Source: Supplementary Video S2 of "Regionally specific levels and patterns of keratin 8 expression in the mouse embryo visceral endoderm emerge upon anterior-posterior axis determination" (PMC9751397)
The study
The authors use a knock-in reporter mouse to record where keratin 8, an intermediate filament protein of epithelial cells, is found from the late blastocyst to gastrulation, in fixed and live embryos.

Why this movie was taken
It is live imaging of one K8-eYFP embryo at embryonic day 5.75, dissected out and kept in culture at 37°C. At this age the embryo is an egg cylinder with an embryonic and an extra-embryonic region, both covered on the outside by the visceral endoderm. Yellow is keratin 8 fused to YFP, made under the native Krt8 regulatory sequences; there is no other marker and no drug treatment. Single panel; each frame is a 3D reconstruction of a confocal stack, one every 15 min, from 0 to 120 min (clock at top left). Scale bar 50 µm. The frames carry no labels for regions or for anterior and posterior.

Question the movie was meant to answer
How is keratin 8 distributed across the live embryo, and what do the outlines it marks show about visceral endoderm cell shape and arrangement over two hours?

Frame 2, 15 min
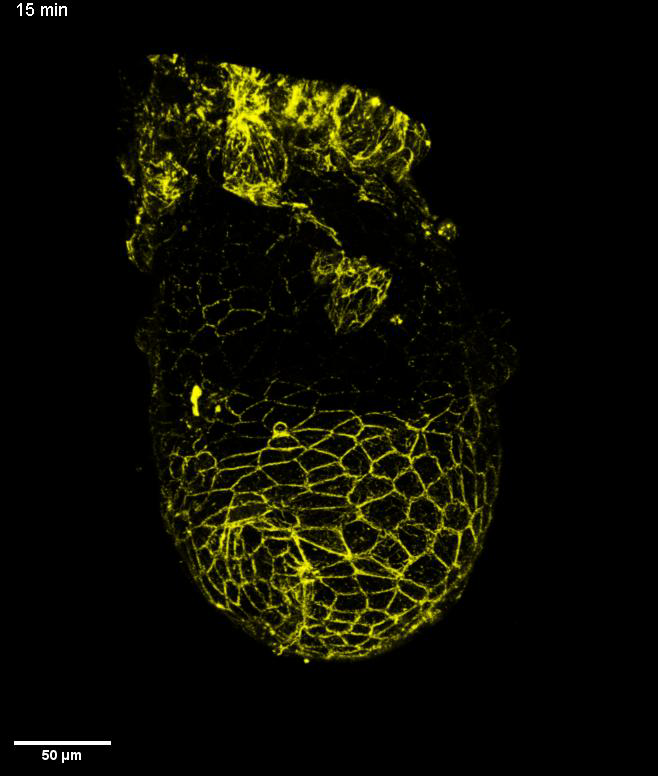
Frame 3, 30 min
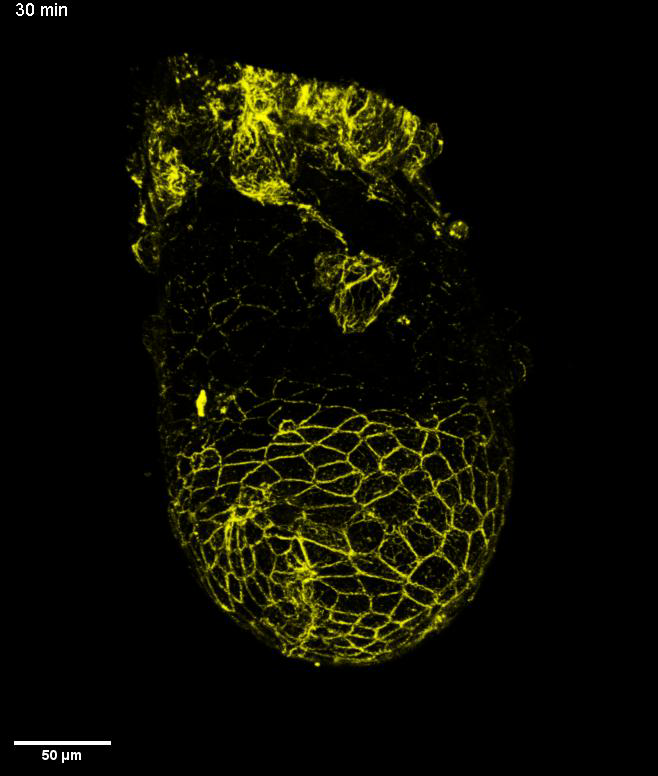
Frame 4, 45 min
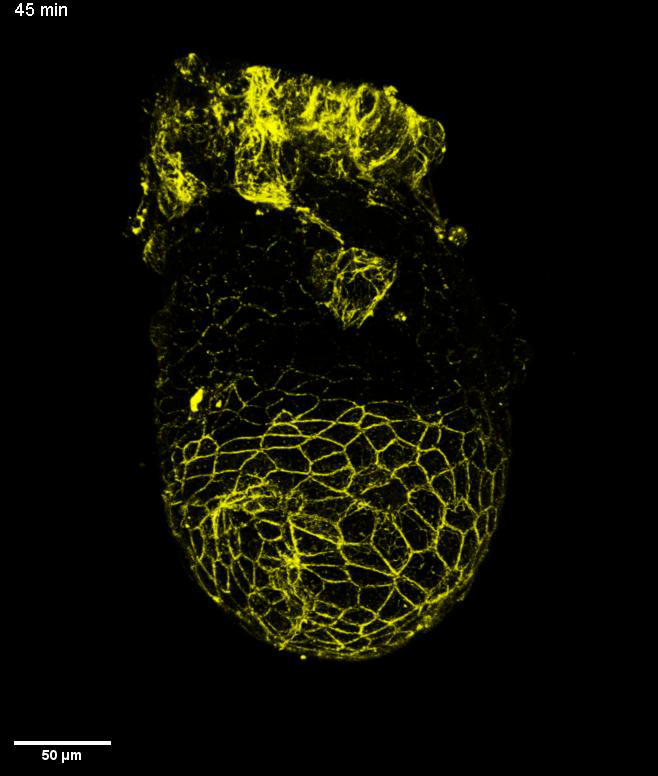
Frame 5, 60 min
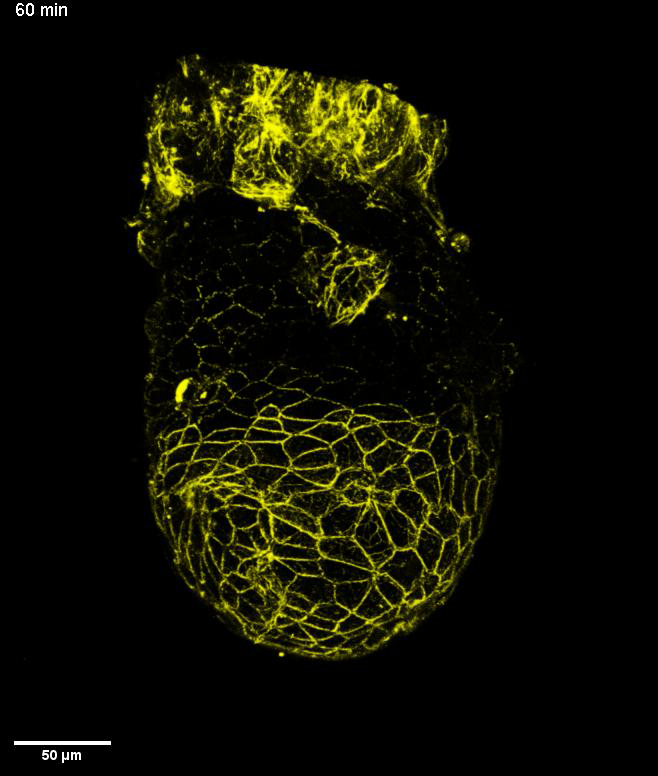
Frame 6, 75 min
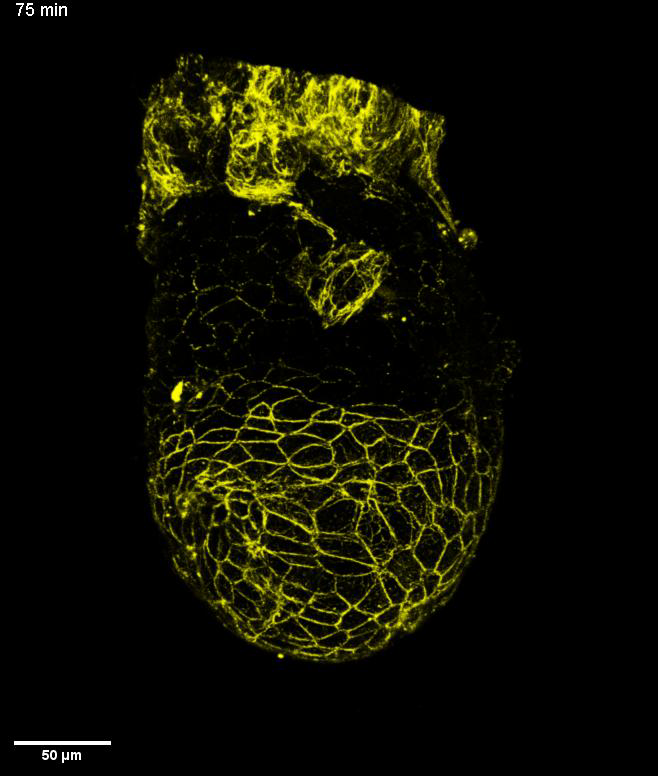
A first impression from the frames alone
Keratin 8 acts as a label-free mitosis reporter: smooth fill, granules or ragged outlines, then two small cells. Seen: several cells lose interior puncta, fill evenly and faintly, and are replaced within 15-30 min by two small profiles. The 45-60 min case also has neighbouring borders drawn into a bright node, and the new border persists at 75 min. Known: diffuse keratin accompanies mitosis in K8-YFP blastocysts. Inference: the same cycle probably operates in the post-implantation visceral endoderm, while border keratin is kept well enough that the sheet shows no gap. Whether the dividing cell keeps its junctional keratin or neighbours supply the visible border is unresolved.

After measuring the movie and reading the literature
Keratin turns diffuse as embryo surface cells divide
In one live early mouse embryo, four surface cells showed speckled keratin turning into an even haze, and two of them (probably a third) were then replaced by two small cells while border keratin stayed visible, much as already reported for this same reporter mouse at the earlier blastocyst stage.

Two things could not be tested here. The live movie has no chromosome marker, so mitosis is inferred from keratin and cell outlines; and adjoining borders cannot be assigned to one cell or its neighbour.

The visceral endoderm of this single E5.75 embryo shows keratin 8 as bright borders with specks inside each cell. The first reader saw cells lose the specks, fill evenly and give way to two small cells. That holds for a small number. I ranked 427 cells-in-frames by evenness: the four most even were four different cells (0.26-0.35; median 0.69), and among 73 cells of matched dimness three stood apart from the rest (0.30 or less against 0.49 or more). Two of the four then clearly became two small cells, one probably did, and one is too crowded to judge.

Cell A is smooth at 45 min, two at 60 min, with a new border still there at 90 min. Cell C is smooth at 60 min, evenly brighter at 75 min, and two small cells at 90 and 105 min. D gives two ragged profiles that cannot be followed further. The dark gaps between specks fill in, so keratin spreads out and has not merely left focus. Median border signal stays near that of other cells, but its weakest parts dim, so partial border loss is open.

One result complicates C: a neighbour grows from 556 to 1079 px into the vacated space, so rearrangement is part of that event.

A fixed embryo with DAPI, Video4, offers independent but limited support: the second and third most even of 179 keratin discs lie over compact chromatin, one bar-shaped. Against this, the most even disc there lies over ordinary DAPI, most even patches in Video3 lack condensed chromatin, and speck counts overlap between condensed and other nuclei. Evenness is therefore not a dependable mitosis detector, and nobody has measured how many divisions it misses.

Division is still the best explanation (about 90% for A, 85% for C). Compression, focus loss and cell death fit poorly.

The source paper uses the movie for shapes and rosettes; its only figure of this experiment, S2A, includes smooth cells unmarked. The paper that introduced the mouse already described this cycle in trophectoderm: persistent border dots, a transient diffuse signal and reversible granules. Endoderm divisions at this stage are also published. What is left is a new tissue for a known behaviour. Bright nodes follow both clear divisions, but they join no unusual number of cells, so no rosette claim is made, in line with earlier work that saw none formed by division.

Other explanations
1. Rearrangement or intercalation producing two small cells: in A the pair sits in the mother's place among the same neighbours (about 6%). In C one neighbour nearly doubles in area and spreads between the pair, so rearrangement accompanies division or could mimic it (about 10%). D about 25%, B about 50%.
2. Focus or projection loss of apical specks (3-5 µm steps): against, edges stay sharp, adjacent cells keep specks, and dark pixels fill in; about 3%.
3. Compression or display flattening: against, patches follow cell outlines and of 73 brightness-matched cells only A, C and D fall below 0.49; about 2%.
4. Apoptosis or extrusion: against, two bordered cells persist 15-30 min or more (A, C); about 2%.
5. Border keratin from mother or from neighbours: not resolvable, since adjoining borders appear as one line at about 0.5 µm per pixel. The trophectoderm report favours retention by the dividing cell; the weaker low end of the border signal leaves partial loss open.

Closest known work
Nearest: PMC4355630 (Schwarz 2015; opened by keyword), same K8-YFP mouse. In dividing trophectoderm, dotted border keratin persists throughout mitosis, diffuse cytoplasmic signal rises on entry and clears at the end, and late blastocysts show reversible granules and fast network recovery. Same cycle; new here is only the tissue and stage (embryonic VE, E5.75).
PMC6553843 (Antonica 2019; opened by keyword): live VE divisions during AVE migration with a Fucci reporter; no keratin passage returned.
PMC3274502 (Trichas 2012; opened by keyword): VE rosettes form by intercalation; none of five formed by division.
PMC7010626 (K8 knock-in keratin-desmosome scaffold; opened, no match for mitosis).

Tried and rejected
Watershed-core ranking by high-pass SD was less selective because over-split cells pass. Disc scan without a brightness cap picked saturated nodes. DAPI brightness alone did not separate condensed from interphase nuclei; shape by eye was needed, and Video4 frames 170 and 199 returned no nuclei. Rosette idea: division nodes have 4 cells within 7 px, shared by 52 of 150 vertices in frame 5 (17 have 5), so unexceptional. Events first scored as neighbour-conserving: kept for A, withdrawn for C. Other distinctive cells viewed at the embryonic border and distally showed no smooth-to-pair sequence. No count of divisions lacking a smooth phase was made.

